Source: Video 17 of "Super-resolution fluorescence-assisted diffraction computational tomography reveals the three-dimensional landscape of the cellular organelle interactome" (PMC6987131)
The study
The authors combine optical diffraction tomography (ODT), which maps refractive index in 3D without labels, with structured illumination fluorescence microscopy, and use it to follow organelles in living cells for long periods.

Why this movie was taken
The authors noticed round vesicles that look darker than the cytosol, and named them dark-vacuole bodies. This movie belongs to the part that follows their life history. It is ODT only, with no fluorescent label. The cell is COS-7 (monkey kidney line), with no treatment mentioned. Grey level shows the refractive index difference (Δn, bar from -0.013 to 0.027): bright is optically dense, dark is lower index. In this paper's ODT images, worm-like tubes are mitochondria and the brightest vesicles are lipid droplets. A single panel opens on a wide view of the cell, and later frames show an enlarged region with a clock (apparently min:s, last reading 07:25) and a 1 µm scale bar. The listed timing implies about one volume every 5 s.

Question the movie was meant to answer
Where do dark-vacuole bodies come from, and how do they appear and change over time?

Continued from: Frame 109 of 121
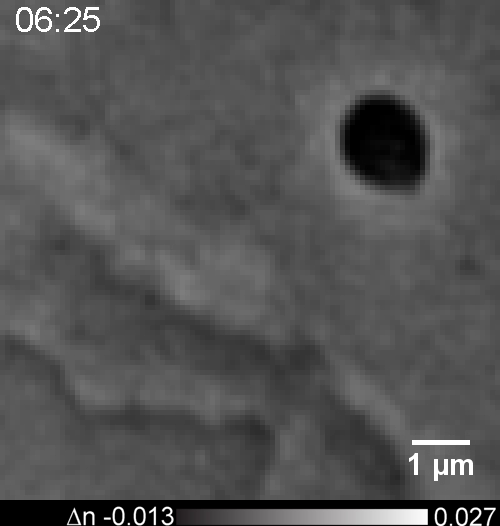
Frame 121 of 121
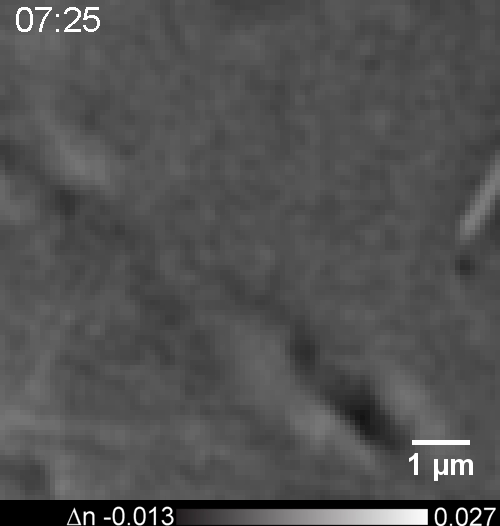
The vacuole's life ends abruptly, about five minutes after it closed. It is nearly round, about 1.6 µm wide, at 06:25 and gone by 06:30, along with its denser surround; its place is already as dense as the cytosol around it and stays so to 07:25. It leaves no fragments or shrinking remnant, and its lumen was fully dark to the end, so slow drainage fits poorly. Probably it fused with the plasma membrane and expelled its fluid, or its membrane ruptured and it collapsed. In RPE1 cells many young macropinosomes collapse back to the plasma membrane before gaining endosomal identity (PMC8590015). Moving out of plane is possible, but the ridge, the sheet edge and a tiny low-index spot nearby all carry on unbroken, which argues against a focus jump. Without a membrane marker, fusion and rupture cannot be told apart.

The vacuole therefore did not visibly mature into a perinuclear body, and closing did not make it long-lived. The tiny low-index spot, about 2.5 µm away, predates the loss and stays put, so it is not debris; a dense rod, probably a mitochondrion, reaches near it by 07:25.

The margin keeps working: its sheet spreads over most of the open bay by 07:05, and a low-index cleft deepens between dense folds by 07:25, with no closed vacuole yet.

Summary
The COS-7 edge behaves as an actin-driven ruffling margin that occasionally traps fluid. The opening frames magnify a single volume; living time starts with the clock. From 00:05 the margin spreads thin sheets, folds them and withdraws within seconds. At 00:55-01:10 a flap arcs over a low-index space, which shrinks to a small pocket. By about 01:30 two dense folds meet on its outer side and appear to close it.

The resulting vacuole first moves inward quickly, then drifts slowly. Its cross-section almost triples between 01:30 and 02:35, from about 0.7 to 2.0 µm², then varies between about 1.7 and 2.0 µm². It loses its lobes, is pulled out of shape more than once and rounds up again, as a fluid-filled compartment under membrane tension would. It is nearly round at 06:25 and gone by 06:30. Fusion with the plasma membrane or rupture is likely, but leaving the imaged plane cannot be fully excluded. Meanwhile the margin makes several more partial enclosures, and none leaves a lasting vacuole.

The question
This movie answers the question partly. For one vacuole the origin is fairly clear: it forms at the cell surface when ruffles fold around low-index space, resembling macropinocytosis (frames 43-50, 00:55-01:30). It then separates from the margin while enlarging (frames 50-63), persists about five minutes while changing shape without sustained growth after 02:35 (frames 63-109), and disappears within one 5 s step (frames 109-110).

Membrane sealing is not resolved, and neither uptake of medium nor the mode of loss is shown directly. The early enlargement could be fluid entry, merging lobes or settling into the imaged plane. The vacuole never reaches the perinuclear cluster, so the dark bodies in frame 1 need not share this origin, and one event cannot show how common it is. Another movie from the study shows small dark bodies meeting and merging into larger ones, a second route of growth not seen here.

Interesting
1. *Most enclosures fail.* Hollows at 00:10, 00:35, 02:10, 04:30, 05:05 and 06:05 fill or reopen. In macrophages, blocking PI3-kinase lets ruffles fold into closed-looking pockets that then retract (PMC8355319), so weak local PI3-kinase activity is one candidate. I am moderately confident of the pattern, not the cause. Test with actin and PI(3,4,5)P3 reporters, a fluid dextran and PI3-kinase inhibition.

2. *The vacuole vanishes at nearly full size.* In macrophages, macropinosomes shrink by losing ions and water as they mature (PMC9630563), whereas in RPE1 cells only about 40% of new macropinosomes gain endosomal identity and the others collapse back to the plasma membrane (PMC8590015). This vacuole lost only about a tenth of its cross-section in its last 15 s, and moved about 0.5 µm in its last 10 s, so regurgitation or rupture fits better than slow shrinkage. I am confident that it disappears, but unsure how. Test with preloaded pH-sensitive dextran, a membrane marker, a FYVE reporter, a galectin damage reporter and inspection of all z-planes.

3. *The lumen reads well below the space beyond the margin.* That space sits near Δn = 0, as plain medium should, while the lumen falls to about -0.010 or lower. Trapped medium alone should read near zero, and dark fringes along the margin reach a similar depth, so optical undershoot probably exaggerates the lumen's darkness. The space outside might also hold a thin lamella, making the "edge" a dorsal ruffle. Confidence is moderate for undershoot, low for the lamella. Test with a membrane dye, z-sections and media of known refractive index.

